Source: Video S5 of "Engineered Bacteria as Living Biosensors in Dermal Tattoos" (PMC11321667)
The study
The authors enclose engineered E. coli in alginate hydrogel beads (microgels, mean diameter about 150 µm when made) using microfluidics, and place the beads with a commercial tattoo gun into a transparent agarose block used as a skin mimic. They test whether such bacteria can serve as sensors there.

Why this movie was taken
It tests the bacteria after tattooing. It shows one tattooed microgel in agarose made with LB medium, calcium and 1 mM IPTG, a small molecule used as a model biomarker. The bacteria carry a GFP reporter under IPTG-inducible control (BL21-DE3 according to the methods; the strain table is unclear). Single panel, widefield fluorescence; green is the GFP channel, and the gel itself is not stained in this channel. Held at 30 °C. The printed clock runs from 00:00:00 to 02:00:00 (h:min:s) over 25 frames, so probably about 5 min per frame. Scale bar 20 µm. The identification rests on the file's caption and the irregular outline in the frames.

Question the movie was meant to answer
Does the green signal from the bacteria in a tattooed microgel change over two hours with IPTG in the surrounding agarose, and if so, where and when?

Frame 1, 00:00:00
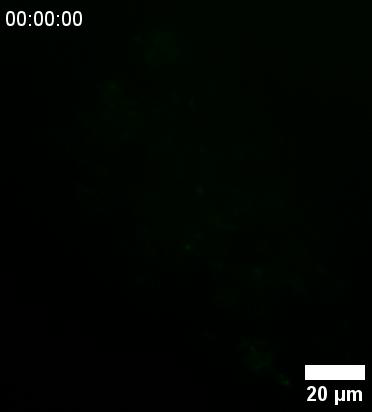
The E. coli here sit in a calcium-crosslinked alginate microgel, whose mesh holds cells back but lets small molecules through. The surrounding agarose supplies LB nutrients, calcium that keeps the alginate crosslinked, and IPTG. In well-studied lac-based switches, IPTG enters the cell and binds the LacI repressor, which lets go of its operator so that transcription can start. In BL21(DE3), this normally also releases T7 RNA polymerase, though the exact reporter design is unclear here. GFP must then be translated, folded and oxidised into its fluorescent form, so signal should lag behind the inducer. IPTG should cross a gel this small within seconds to minutes, so a longer delay would more likely reflect gene expression, GFP maturation or recovery from tattooing than diffusion. The experiment asks whether the bacteria survive needle delivery well enough to sense and respond.

At clock zero the population is essentially uninduced, or has not yet accumulated detectable GFP. Only a few faint points, about the size of single cells or small clusters, and some hazy patches rise above the dark field. These are probably leaky expression, early induction or autofluorescence. Because only GFP gives contrast, dark regions may still hold living bacteria, and neither cell number nor viability can be judged yet.

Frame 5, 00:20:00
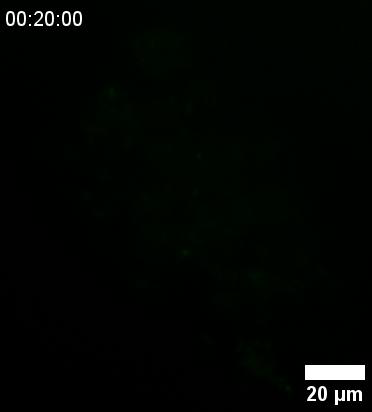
The bacteria have not visibly raised their GFP output in the first 20 minutes. The same few faint points and hazy patches persist. Gel and empty agarose dim slightly together over the first 10 to 15 minutes, so that small loss is not a bacterial response and probably reflects fading background. The points keep roughly the same arrangement, as expected if their sources are held in the gel, although a common shift of about 3 µm suggests the gel or stage drifted.

IPTG has probably already reached the cells, so this quiet period fits the lag expected for expression, while transcripts and still-immature GFP build up below detection. Cells recovering from tattooing, or leaving a non-growing state, could extend it. The lack of a rise makes early induction a weaker explanation for the initial faint spots than leaky expression or autofluorescence. It cannot yet separate a slow response from damaged or unresponsive cells, and the time between tattooing and clock zero is unknown, so the true lag could be longer than 20 minutes.

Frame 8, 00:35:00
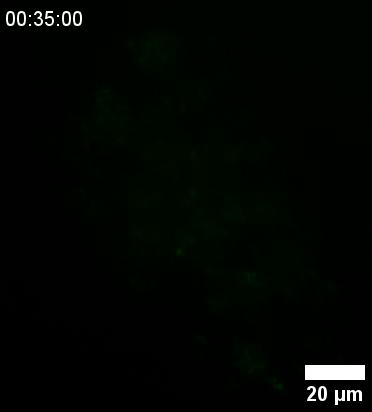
The bacteria are probably starting to respond: GFP signal rises slightly but progressively from about 25 to 35 minutes, while the empty agarose stays level. That timing fits induced GFP finally maturing faster than it is diluted or lost, although cell division could also add signal and a small focus change could sharpen some patches.

The clearest local gains are at a compact point in the interior and at small clusters at the far tip and margins, while the interior haze brightens at least as much as the rim. Much of the gain comes from places that were already lit, so at least those patches probably hold living, expressing cells, making pure autofluorescence a weaker explanation there. The response is uneven, with no front moving inward from the edge. This argues against IPTG delivery as the limit and suggests differences in local cell density, depth or recovery. The whole pattern keeps shifting together, so this is drift of the gel or stage, not bacterial movement.

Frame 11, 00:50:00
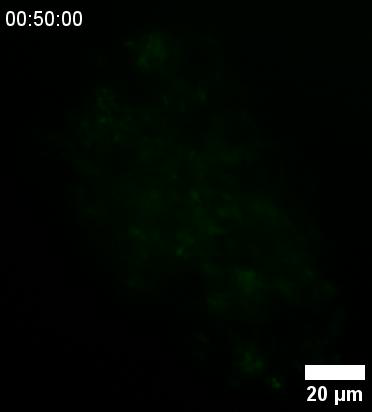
The bacteria are now accumulating GFP across much of the microgel: the weak trend of 35 minutes has continued through every time point to 50 minutes, each five-minute gain larger than the one before. Interior groups that were barely detectable now form a patchy network, and the marginal groups brighten too. GFP is usually stable in E. coli, so sustained transcription would make signal build up as successive molecules mature, and the growing gains suggest that net production is still ramping up. Growth may contribute, but individual cells cannot be counted.

Interior and margin rise together, again without an inward front, so local cell density, depth and cell state probably set the pattern. The compact interior point that brightened up to 35 minutes now gains only slightly while the haze around it rises by more than half. Its source may be slowing or moving slightly out of focus, and its earlier rise argues against pure autofluorescence. The gel's surroundings stay dark, with no visible sign of fluorescent cells escaping. Without an IPTG-free control here, the rise fits induction but does not prove it.

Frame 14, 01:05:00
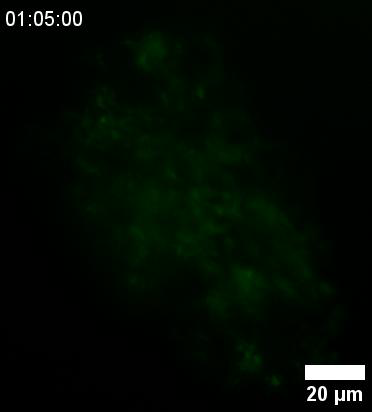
The bacteria keep adding GFP at each time point from 50 to 65 minutes, and each gain is slightly larger than the last. On average the gain is strongest in the interior, where separate groups merge into an almost continuous glow, while along one flank a faint band fills in. One compact point near the opposite margin nearly doubles in brightness. In widefield, the interior glow probably comes largely from expressing cells above and below focus. GFP freed by lysed cells is less likely: in other work even a 70 kDa dextran, larger than GFP, moved readily through alginate (PMC12355097), so free GFP would not be expected to build up.

The compact interior point gains less than the haze around it and is being lost among its neighbours, and the small cluster at the far tip also gains little. This fits slower or already limited expression in those cells, although a slight focus shift could contribute. Persistent dark gaps may lack cells or hold silent ones. Rising GFP per cell and growth in cell number remain inseparable here, with no clear plateau yet.

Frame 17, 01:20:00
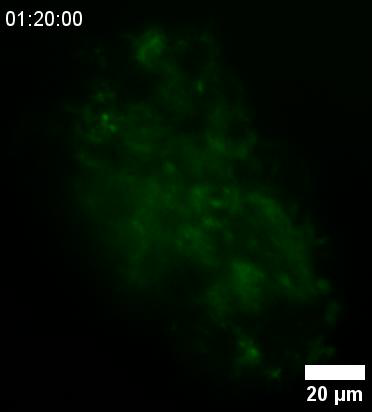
The bacteria are still building up GFP throughout the microgel, brightening at every time point from 65 to 80 minutes with no sign of a plateau. Signal above the starting level nearly doubles in these 15 minutes. In LB at 30 °C, E. coli typically needs about half an hour or more to double, so growth alone probably cannot explain the rise and more GFP per cell is likely, provided the display brightness is roughly linear.

Interior groups gain strongly, the flank band becomes a well-defined arc, and faint clusters just outside it grow clearer. Those clusters brighten roughly in place, so they are more likely late-detected cells at the gel edge than escaping bacteria. The compact point near the opposite margin doubles again and is now the brightest in the gel, while the cluster at the far tip still gains little, so response or cell content remains uneven.

The compact interior point now brightens and broadens into a small patch, which fits living, expressing cells there, though a focus shift or glow from cells at other depths could contribute.

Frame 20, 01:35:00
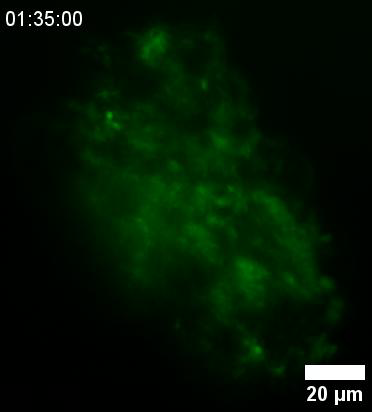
The bacteria are still adding GFP faster than they lose or dilute it: signal climbs at each time point from 80 to 95 minutes, again without a plateau. Interior groups, the flank arc and the single brightest point near the opposite margin all rise by about half, whereas the hazy cluster beside that point and the far tip, both visible from the start, gain much less. Early visibility therefore does not predict a strong later response, as expected if cells differ in how fast they express or in how many lie in each group.

The patches brighten largely within their existing outlines, which fits rising GFP per cell. Growth is not excluded: in this study's brightfield movie of untattooed gels, rounded colonies became obvious only after several hours at room temperature, so their absence here says little. In other work, producing GFP from a T7 promoter slowed E. coli growth only slightly (PMC7137236).

GFP needs oxygen to mature, so continued interior brightening gives no sign of severe oxygen limitation, although widefield cannot isolate the core. Persistent dark gaps still suggest regions with few or silent cells.

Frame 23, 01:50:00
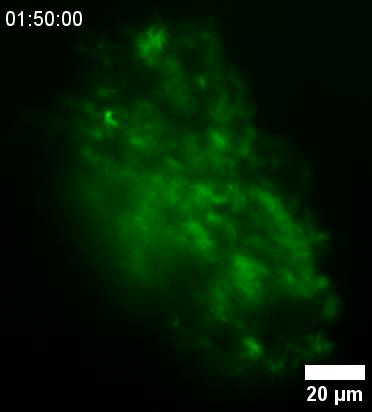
The bacteria are making GFP at an increasing net rate: signal rises at each time point from 95 to 110 minutes by slightly more each time, with no plateau. A stable protein made at a constant rate would give equal steps, so total output is probably still growing, through more cells, more active transcription or more cells responding. The relative rise is slowing, to a doubling time of about 24 minutes, so growth could supply a larger share than at 80 minutes.

Several interior groups gain strongly and now stand out as compact patches about 5 to 7 µm across, while the glow along the flank opposite the arc also strengthens, probably from expressing cells out of focus. The patches could be small microcolonies. However, some fine points blur as the patches sharpen, so a slight focus shift could explain part of this.

The lit region does not clearly expand and no fluorescent cells appear to spread into the agarose, which fits continued retention by the gel. A faint diffuse glow is growing in the agarose, probably scattered or out-of-focus light, though some released GFP cannot be excluded. Dark gaps persist, so uneven cell content or responsiveness remains likely.

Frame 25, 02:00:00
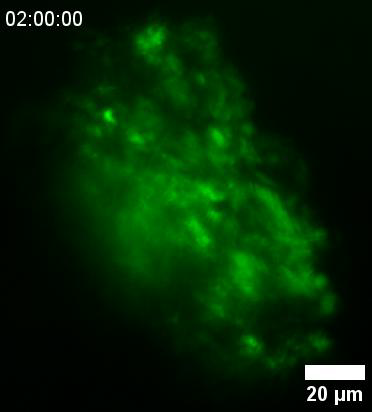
The bacteria are still accumulating GFP when the movie ends, so two hours is not long enough to show their maximum output. The last two gains, to 115 and then 120 minutes, are the largest of the movie and continue the earlier trend, in the interior patches, the flank arc and the diffuse glow opposite it. The final step comes with a small common shift and changes in fine detail, so refocusing probably sharpens a few interior patches beyond this, but the gel as a whole follows its earlier course. The patches brighten without clearly enlarging, which leaves growth versus GFP per cell unresolved.

Overall, many cells probably survived tattooing with working gene expression: after about 25 quiet minutes, GFP rose across the microgel in a patchy pattern, with rim and interior both reaching half their final signal at about 95 minutes. That fits IPTG reaching the cells quickly and expression setting the pace. Persistent dark gaps may lack cells or hold silent ones. No fluorescent cells visibly escape, although the agarose gains a faint diffuse glow. Without an IPTG-free control, this movie alone cannot prove that IPTG caused the rise.

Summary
Alginate holds the E. coli in place while nutrients and IPTG from the agarose can reach them. In lac-based switches, IPTG lifts LacI repression; GFP must then be transcribed, translated and matured with oxygen before it is detectable. The cells begin nearly dark at clock zero, with only faint points and haze, and their output shows no rise for about 25 minutes. A weak rise appears by 35 minutes and spreads through a patchy network by 50. By 65 minutes interior groups merge into an almost continuous glow, partly from cells out of focus. From 65 to 80 minutes the signal nearly doubles, too fast for growth alone, so GFP per cell is probably rising. Five-minute gains keep increasing to the end, and the signal is still climbing at 120 minutes. Rim and interior rise on the same schedule, so gene expression or cell recovery probably sets the pace, rather than IPTG delivery. No fluorescent cells visibly escape, although a faint diffuse glow grows in the agarose, probably stray light.

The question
Yes: the bacteria's GFP signal increases strongly over two hours with IPTG. It is nearly absent at clock zero, starts to rise at about 25 minutes, is clear across the microgel by 65, reaches half its final level at about 95 and has no plateau by 120. The rise is patchy: strong in interior groups, along one flank arc and at one compact point near the opposite margin, weak at the far tip, with dark gaps persisting and no inward front. The movie clearly shows that signal changes, where and when. It only partly shows that IPTG is the cause: there is no IPTG-free control, the display brightness is not calibrated, and GFP per cell cannot be separated from growth. This study's movie of a round microgel with 0.1 mM IPTG has a similar lag and reaches half its final signal at about the same time, which suggests that tattooing did not greatly delay the response, though dose and conditions differ.

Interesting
1. Cell groups differ in response, and early visibility does not predict it: the far tip and one marginal cluster, visible from the start, gain little, whereas a nearby point and initially dim interior groups brighten strongly. Cells may differ in recovery from tattooing or in expression. I am moderately confident of the pattern, less of its cause, because focus shifts. Confocal tracking of tattooed and untattooed gels with a constitutive second reporter would test this.

2. Dark gaps persist to the end. They may be empty gel, or hold dead or silent cells; this movie cannot say which. The gaps are clear in this focal plane, but their cause is a guess. A DNA stain with a viability dye, plus labelled alginate, would distinguish these.

3. Patches brighten largely without enlarging, yet in the round-gel movie bright cells become long, bent filaments or chains within two hours of 0.1 mM IPTG. Growth may be hidden here by dense, out-of-focus cells, or slowed by confinement or tattooing stress. Burden from making GFP is a weaker explanation, since it slowed E. coli only slightly in other work (PMC7137236). Confidence is low. Counting and measuring cells by confocal imaging with a constitutive marker, with and without IPTG and tattooing, would test it.

